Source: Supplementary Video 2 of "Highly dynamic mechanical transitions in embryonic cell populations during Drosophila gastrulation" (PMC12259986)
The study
The authors use line-scan Brillouin microscopy, an optical method that serves as a proxy for material properties, in living Drosophila embryos during gastrulation. They compare cell populations along the dorso-ventral axis and relate the readings to cell shape.

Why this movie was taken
It is a fluorescence description of the dorsal side (dorsal ectoderm and amnioserosa cell populations) in a living embryo with no perturbation described, filmed with the light-sheet microscope coupled to the Brillouin microscope. Magenta is CaaX-eGFP (membranes); green is H2Av-mRFP (nuclei). Bottom: superficial view of the dorsal side, projection of 4 slices, anterior left, posterior right. Top left (boxed): superficial view, membranes only. Top right: one resliced YZ section, membranes only, dorsal up, ventral down. The printed clock runs from -16.90 to 95.25 min over 54 frames, about 2.1 min apart; what time zero marks is not stated in the material available. A scale bar is drawn but its length is not given here.

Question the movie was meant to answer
How, if at all, do the shape and arrangement of cells on the dorsal side change over this period, in surface view and in cross-section?

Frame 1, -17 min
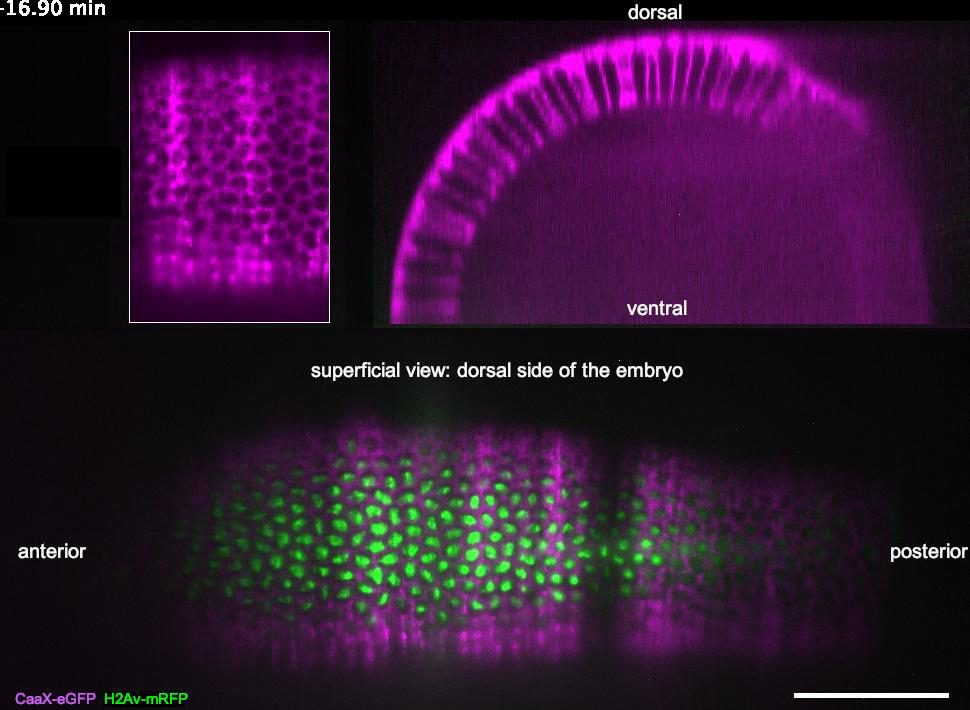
The dorsal side of this embryo is a single-layered epithelium around a yolk-filled interior, probably still cellularizing, before its dorsal cells have visibly diverged in shape. CaaX-eGFP outlines the plasma membranes, and H2Av-mRFP, a histone, marks the nuclei. In the section, closely packed lateral membranes run inward from the surface to a fairly even basal limit, so the cells are narrow columns of almost identical height from the dorsal midline down the clearly imaged flank. One frame cannot show whether those membranes are still growing. The far flank is too dim to compare. From the surface, cells are compact, rounded to polygonal, and each nucleus is evenly spaced from its neighbours, with no mitotic figures evident.

From other work, high Dpp signalling and Zen specify the dorsalmost cells as amnioserosa, which flatten into a squamous sheet, while the flanking cells become dorsal ectoderm. Ventral mesoderm invagination and germband extension meanwhile pull on and rearrange the tissue. No fate marker is present here, so these populations cannot yet be told apart. The movie asks when and where shapes diverge, giving a geometric reference for the Brillouin readings. The dark transverse band towards the posterior is probably light-sheet shadowing, though a fold cannot be excluded from this frame.

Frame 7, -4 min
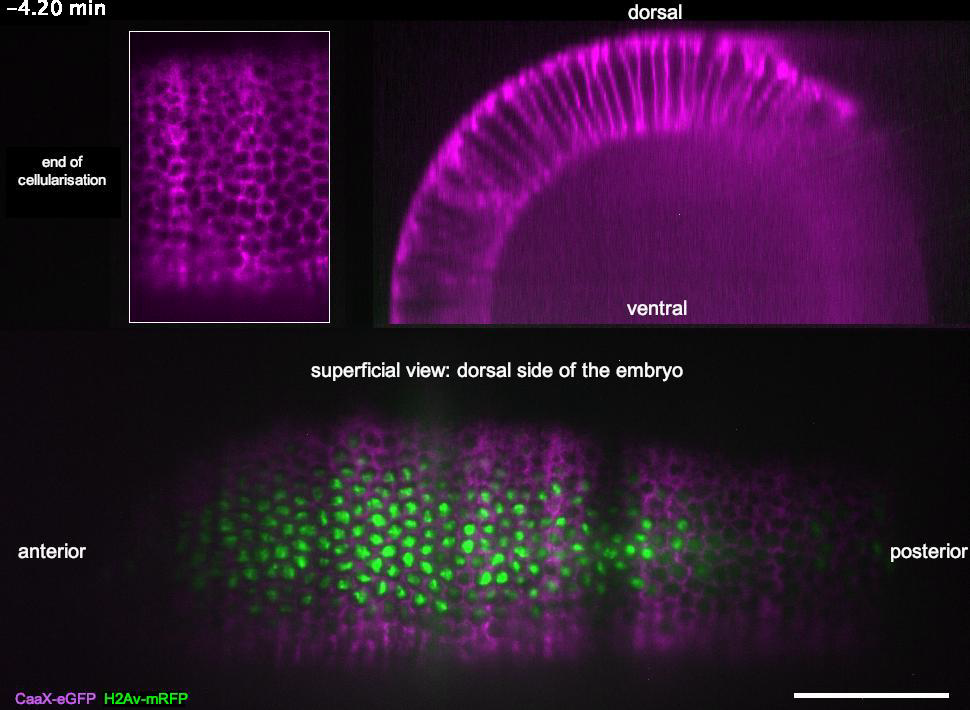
The dorsal cells are still being built: lateral membranes grow inward toward the yolk, lengthening by roughly two-fifths at the dorsal midline and by almost half on the lower part of the clearly imaged flank. The advance is steady and nearly uniform around the dorso-ventral axis, so all the columns end this interval at the same height. The movie's own annotation marks the end of cellularisation only from about -6 min.

In other work, this growth relies on vesicle delivery of new membrane behind the furrow canals, with actomyosin at the front later constricting to close each cell basally. The basal edge now looks more continuous along the flank, consistent with that closure but not proof of it.

At the surface, cells remain compact and unrearranged, with sharper polygonal outlines. Fewer nuclei show at the lateral margins, probably because they have moved below the shallow projection. Lateral membranes on the dorsolateral flank look bowed, but amnioserosa and ectoderm have not clearly diverged.

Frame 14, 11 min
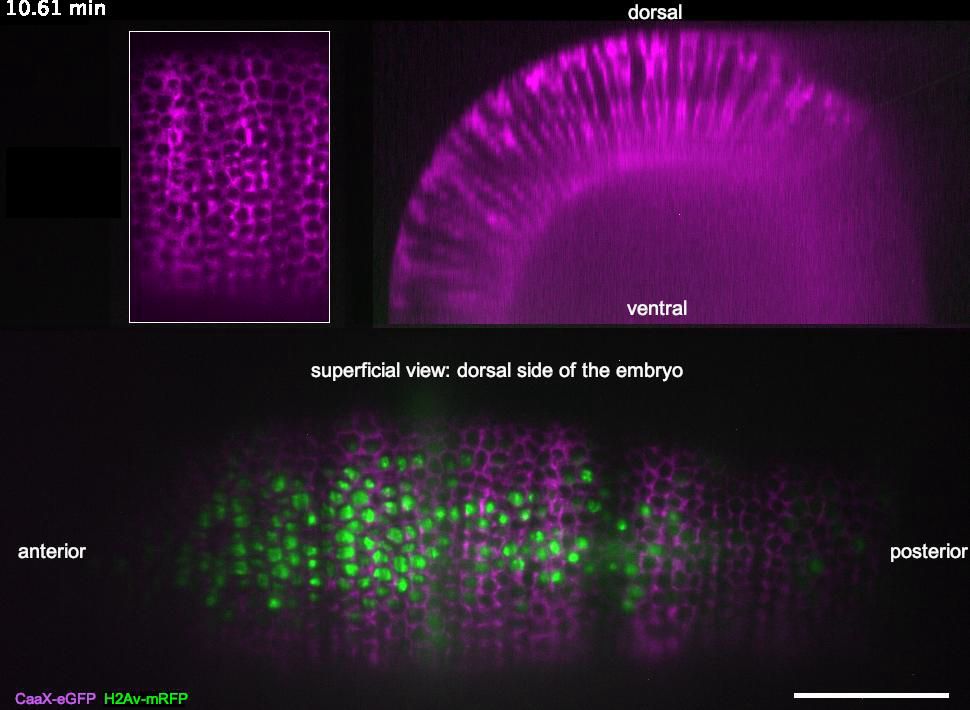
The dorsal epithelium is still columnar, and it is still thickening. The yolk boundary retreats inward at the dorsal midline and on the clearly imaged flank, so dorsal cells look roughly a third taller by 11 min, though the now-diffuse basal band makes their ends hard to place. Membrane growth therefore appears to outlast the "end of cellularisation" annotation, probably alongside basal closure; lengthening of already closed cells would look similar. There is no sign yet of squamous flattening.

The lateral membranes, nearly continuous before, now look broken or oblique, probably because cells are tilting out of the section plane as the tissue begins to move.

At the surface, nuclei lose their even spacing and thin out over the mid-trunk, most likely by settling to unequal depths, since no mitotic figures are evident. Cells become more aligned in transverse rows. From about 6 min, anterior nuclei line up in a narrow transverse row beside a gap, possibly the early cephalic furrow, which in other embryos forms at gastrulation onset.

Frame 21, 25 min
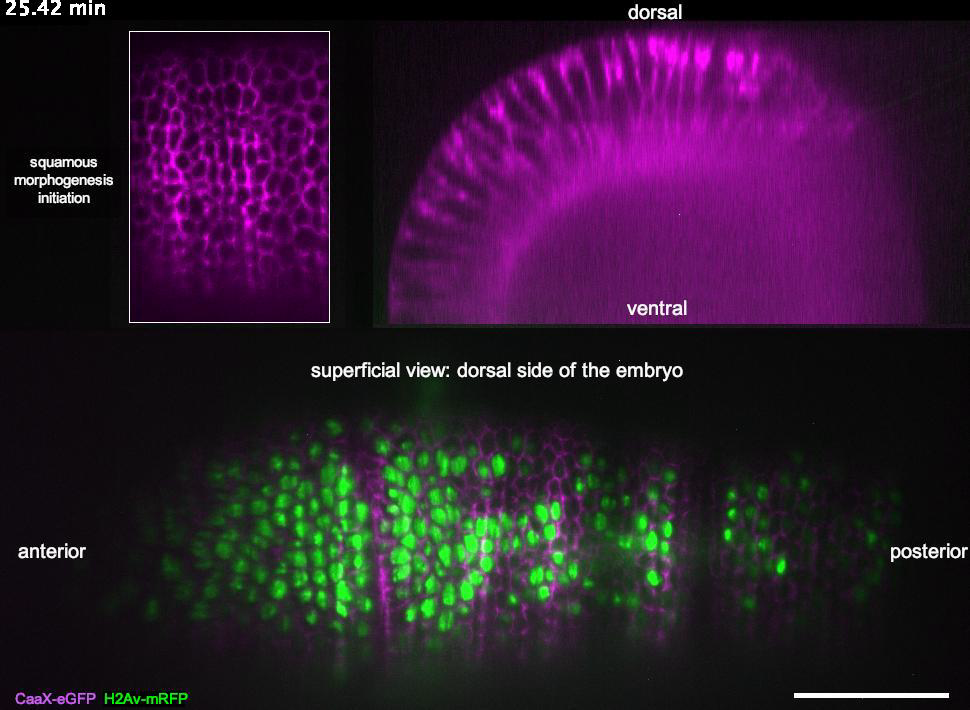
The dorsal epithelium reaches its greatest height and then only just begins to shorten, while folds form at both ends of the trunk. In section, the yolk boundary beneath the midline keeps retreating until about 19-21 min, so cells there gain roughly another tenth. The lower flank peaks earlier, near 15-17 min, and has lost a little by 25 min. Cells are therefore still columnar and dorsally taller than at 11 min when the movie's annotation marks squamous initiation, from 23 min. The first sign of change is spacing: lateral membranes near the midline stand farther apart.

Many more nuclei enter the shallow projection, mostly after 17 min, as expected if nuclei rise apically. The head gains them too, so this is not an amnioserosa-specific sign. Central surface cells remain narrow along the anterior-posterior axis, whereas some lateral cells look broader.

The anterior gap sharpens into a membrane-rich transverse line and moves posteriorly, strengthening the cephalic furrow reading. Trunk nuclei follow, moving almost as fast as the head just behind the cleft and about half as fast in the mid-trunk. A newer posterior gap, probably a dorsal fold, moves anteriorly, shortening the trunk between the two by about a sixth from 19 min. The older dark band stays fixed, favouring shadowing.

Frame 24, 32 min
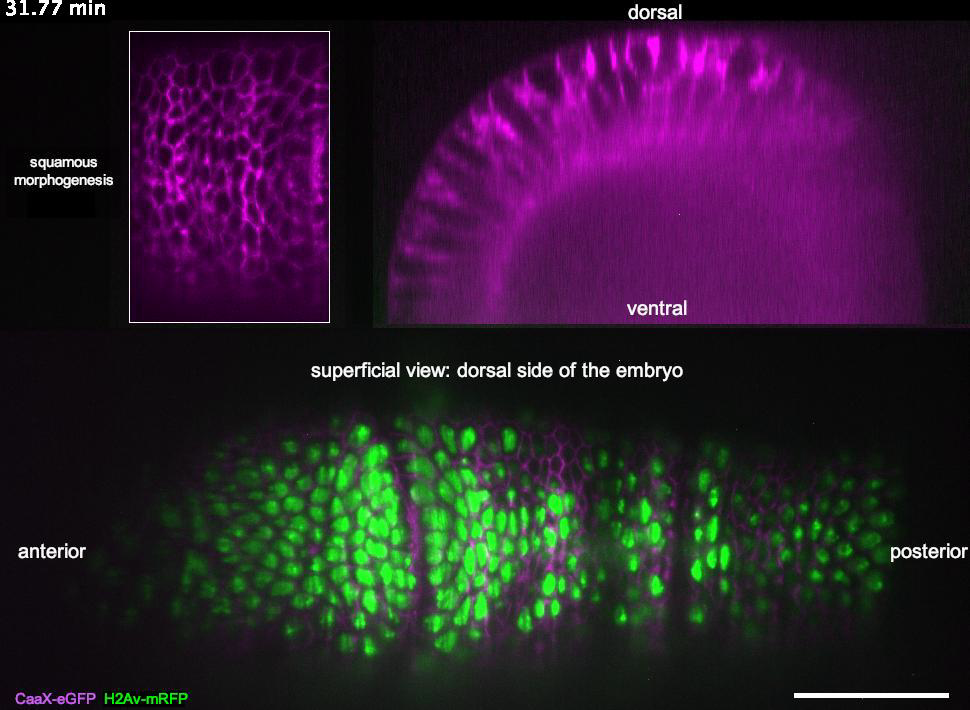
The dorsal tissue is being squeezed between movements from both ends while its cells begin to shorten. The cephalic furrow's membrane-rich cleft keeps advancing posteriorly, and nuclei crowd and elongate along both lips, as expected if cells are tilting into the fold. Behind the posterior gap, nuclei stream anteriorly even faster and gather into a transverse row along its border, while more nuclei appear near the posterior end. This narrows the gap and supports a dorsal fold. The trunk between furrow and fold loses about a fifth of its length in these 6 min. In other embryos, posterior midgut invagination and germband extension drive tissue forward this way; neither source is visible here.

Mid-trunk nuclei drift posteriorly more slowly than the head, and many central cells remain narrow along the anterior-posterior axis. That shape could reflect compression, or the microtubule-dependent elongation known in early amnioserosa.

In section, lateral membranes near the midline become sparser and farther apart. The yolk boundary moves outward, so dorsal and dorsolateral cells lose roughly a tenth of their height and the lower flank about half as much. The annotation's change to "squamous morphogenesis" thus coincides with the first modest thinning, and the flank remains tall.

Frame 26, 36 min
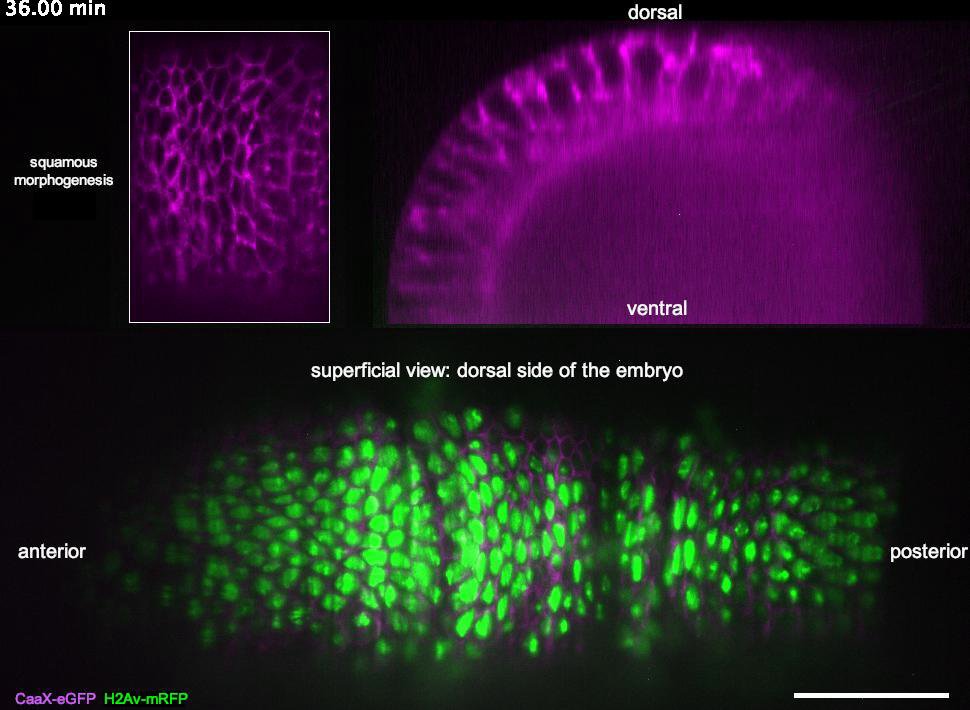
The dorsal epithelium now thins quickly. In section, the yolk boundary moves outward most at the dorsal midline, where cells lose roughly a quarter of their height, although the basal glow makes this approximate. Dorsolateral cells lose about an eighth, while the lower flank loses less than a tenth and stays tall. Lateral membranes near the midline stand farther apart around broader interiors. Shape is therefore diverging along the dorso-ventral axis, as a graded change rather than one confined to the midline. Cells that keep their volume would have to widen as they shorten, but volume is not measured here.

At the surface, many central cells look larger and longer across the embryo while staying narrow along the anterior-posterior axis. Intrinsic elongation, as known in amnioserosa, and squeezing from both ends would both fit.

The squeeze continues: the cephalic furrow cleft shifts posteriorly and exposes less membrane, probably as its lips close together. Posterior nuclei shift forward and more enter the projection, many stretched transversely beside the presumed dorsal fold. That fold also keeps moving anteriorly, so furrow and fold are now little more than half as far apart as when the fold gap became clear near 19 min.

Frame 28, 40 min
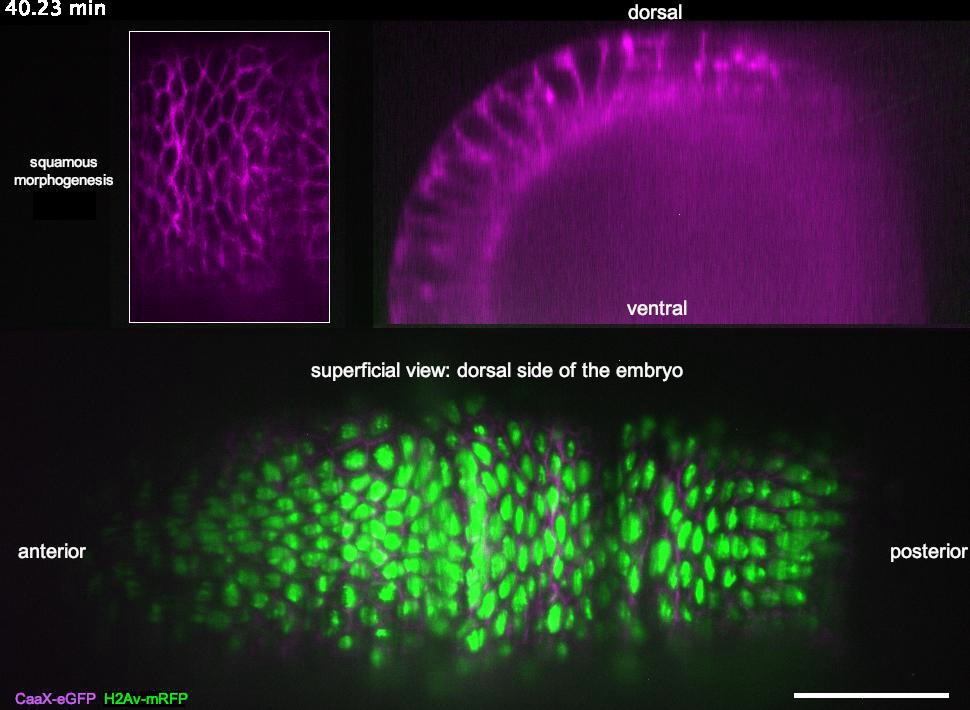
Thinning continues at the dorsal midline, while the clearly imaged flank stays columnar. In section, the yolk boundary beneath the midline moves outward again and the cells lose roughly another fifth of their height, though the basal glow keeps this approximate. Dorsolateral cells lose about a seventh, and their membranes look more slanted, perhaps because these cells lean as their neighbours remodel.

At the surface, central cells show larger outlines that remain longer across the embryo than along it. Mid-trunk nuclei are also stretched transversely, and they now appear at a lateral margin that earlier showed mainly membrane, as expected if flattening cells bring their nuclei closer to the surface, though tissue shifting into the projection could do the same.

From behind, the posterior tissue edge moves forward faster after 38 min, although the nuclei ahead of it do not speed up, so cells are probably leaving the surface at that edge. Nuclei near it become elongated along the body axis, as expected if cells tilt at an advancing rim. Germband extension and posterior midgut movement are likely drivers, but remain unseen. The cephalic furrow's lips close to a narrow seam of crowded nuclei. The dorsal fold's gap closes too and reaches the fixed dark band, so it will be hard to separate from it.

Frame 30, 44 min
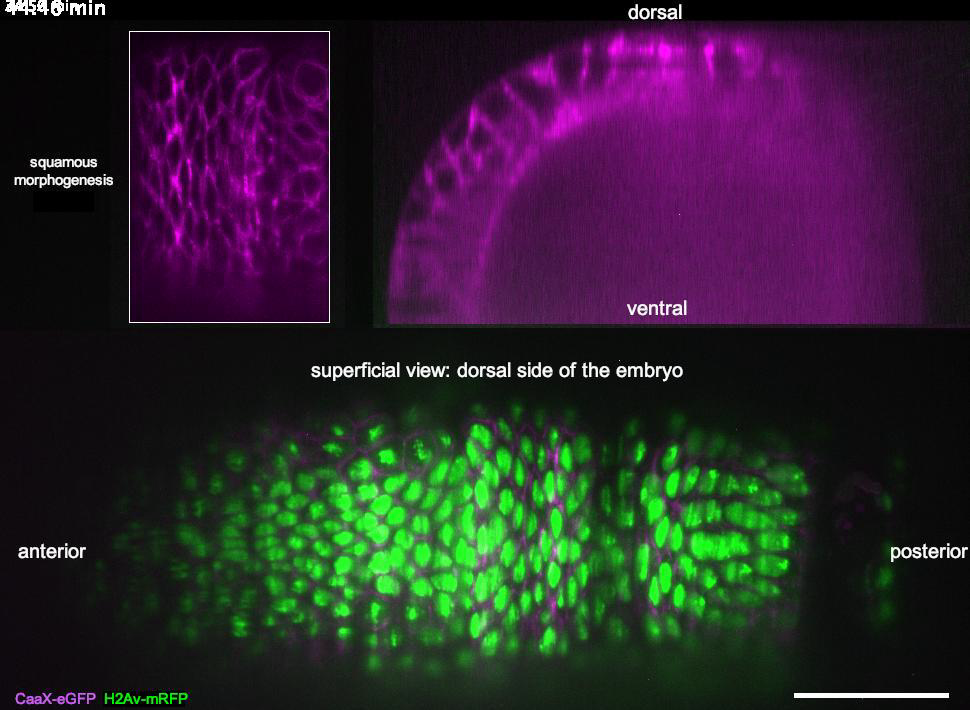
Squamous remodelling now plainly includes cells beyond the dorsal midline. Dorsolateral cells look broader in section, with oblique, widely spaced walls above a bright basal limit, and they lose roughly a sixth of their height. Near the midline the yolk boundary also moves outward again, though the glow blurs its exact place. The lower flank shortens only slightly and remains tall.

The head shows the first convincing signs of mitosis. Just in front of the cephalic furrow, a large rounded cell contains clumpy H2Av-mRFP signal, consistent with chromatin condensation and mitotic rounding. The boxed view is mirrored, which puts its large round outlines in the head too. In other embryos, head mitotic domains begin about 20 min after gastrulation starts (PMC12527948), while amnioserosa cells do not divide.

Head nuclei keep moving back towards the furrow's seam while trunk nuclei behind it have stopped, so the closed-looking furrow is probably still taking in head tissue. Mid-trunk cells stay transversely elongated, without clear mitotic figures.

Posterior tissue keeps advancing, and its nuclei align in longitudinal rows. The foremost nuclei dim as they reach the fixed dark band, so sinking into a fold and shadowing cannot be separated. New nuclei and faint membranes appear behind the advancing edge, perhaps arriving germband or the far lip of the posterior midgut invagination.

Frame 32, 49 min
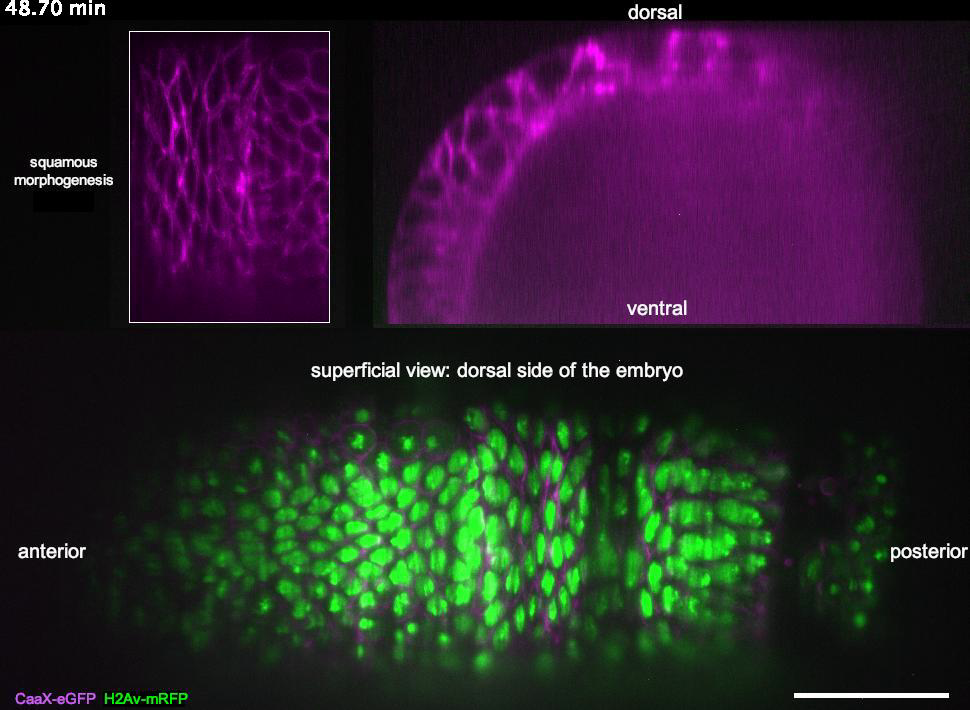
Thinning continues all around the imaged side, fastest dorsally, while tissue arriving from behind is packed more tightly. In section, cells just beside the midline lose roughly another fifth of their height and dorsolateral cells about an eighth, keeping broad interiors between oblique walls. The lower flank also loses nearly a tenth, continuing a slow decline, although its cells remain tall. At the exact midline, blur and a break in the membrane pattern make the reading rough. Mid-trunk surface cells stay transversely elongated.

Head nuclei still move back into the cephalic furrow's seam while the trunk just behind it stays put. Mechanically, other work finds that this furrow absorbs compression arising from head mitoses and germband extension (PMC12527948), which would fit.

The posterior tissue edge advances steadily and the visible nuclear rows ahead of it shorten by roughly a fifth. Their front nuclei creep forward into the fixed dark band, so part of the shortening is tissue passing out of clear view; compression or inward turning at the rim must account for the rest. More small, scattered nuclei appear behind the edge, but their identity remains uncertain.

Several large, rounded head cells now hold compact H2Av-mRFP masses, strengthening the mitosis reading. Two adjacent masses could be separating daughters, but no division can be followed clearly. Mid-trunk cells show no such figures, consistent with non-dividing amnioserosa.

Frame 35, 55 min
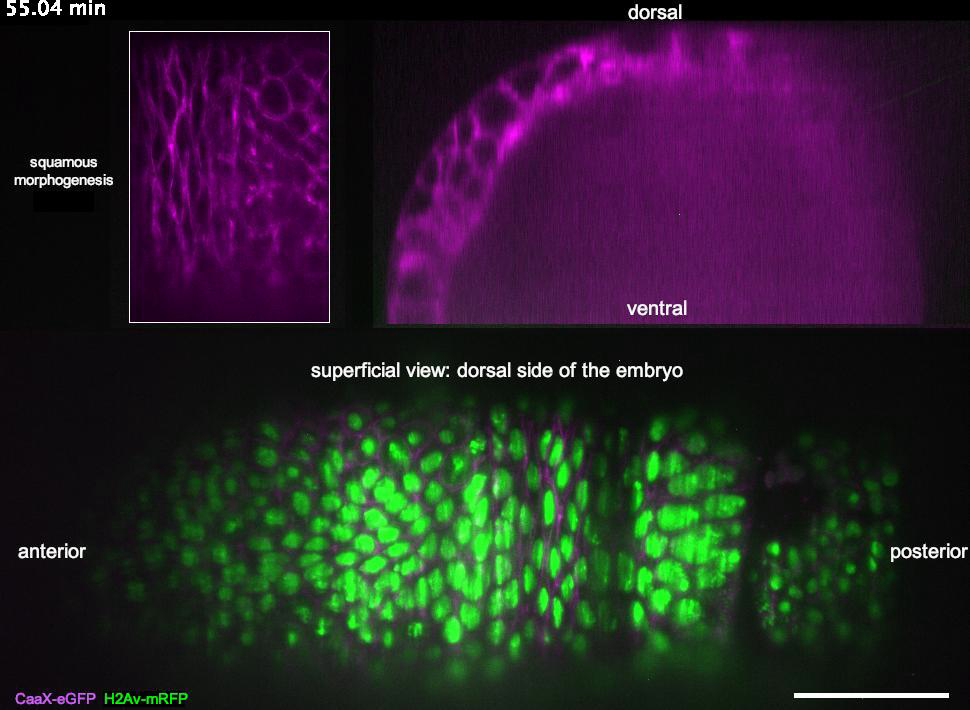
Squamous remodelling now involves the lower flank strongly, although it was the last region to thin. In section, the yolk boundary there moves steadily outward and the cells lose roughly a fifth to a third of their height, with broad, rounded interiors replacing narrow columns. These cells are probably dorsal ectoderm moving towards a cuboidal shape, although mitotic rounding could contribute and nuclei are not shown in this view. Dorsal and dorsolateral cells thin by about a fifth as well; the exact midline remains blurred.

At the surface, mid-trunk membranes look straighter and run farther across the embryo, so these presumptive amnioserosa cells are probably still elongating transversely while staying narrow along the body axis. In other work, such spindle-shaped cells form autonomously and align under confinement by neighbouring tissue (PMC11234378).

Posterior tissue keeps advancing, shortening the visible nuclear rows by about another fifth. The forward limit of these rows lies at the fixed dark band, so it is not a reliable tissue border. More small nuclei follow close behind the edge, consistent with arriving germband, narrowing the gap. Head nuclei still drift back towards the cephalic furrow, more slowly. In the boxed view, a head cell enlarges and rounds, supporting continued mitotic entry, though I cannot follow a division.

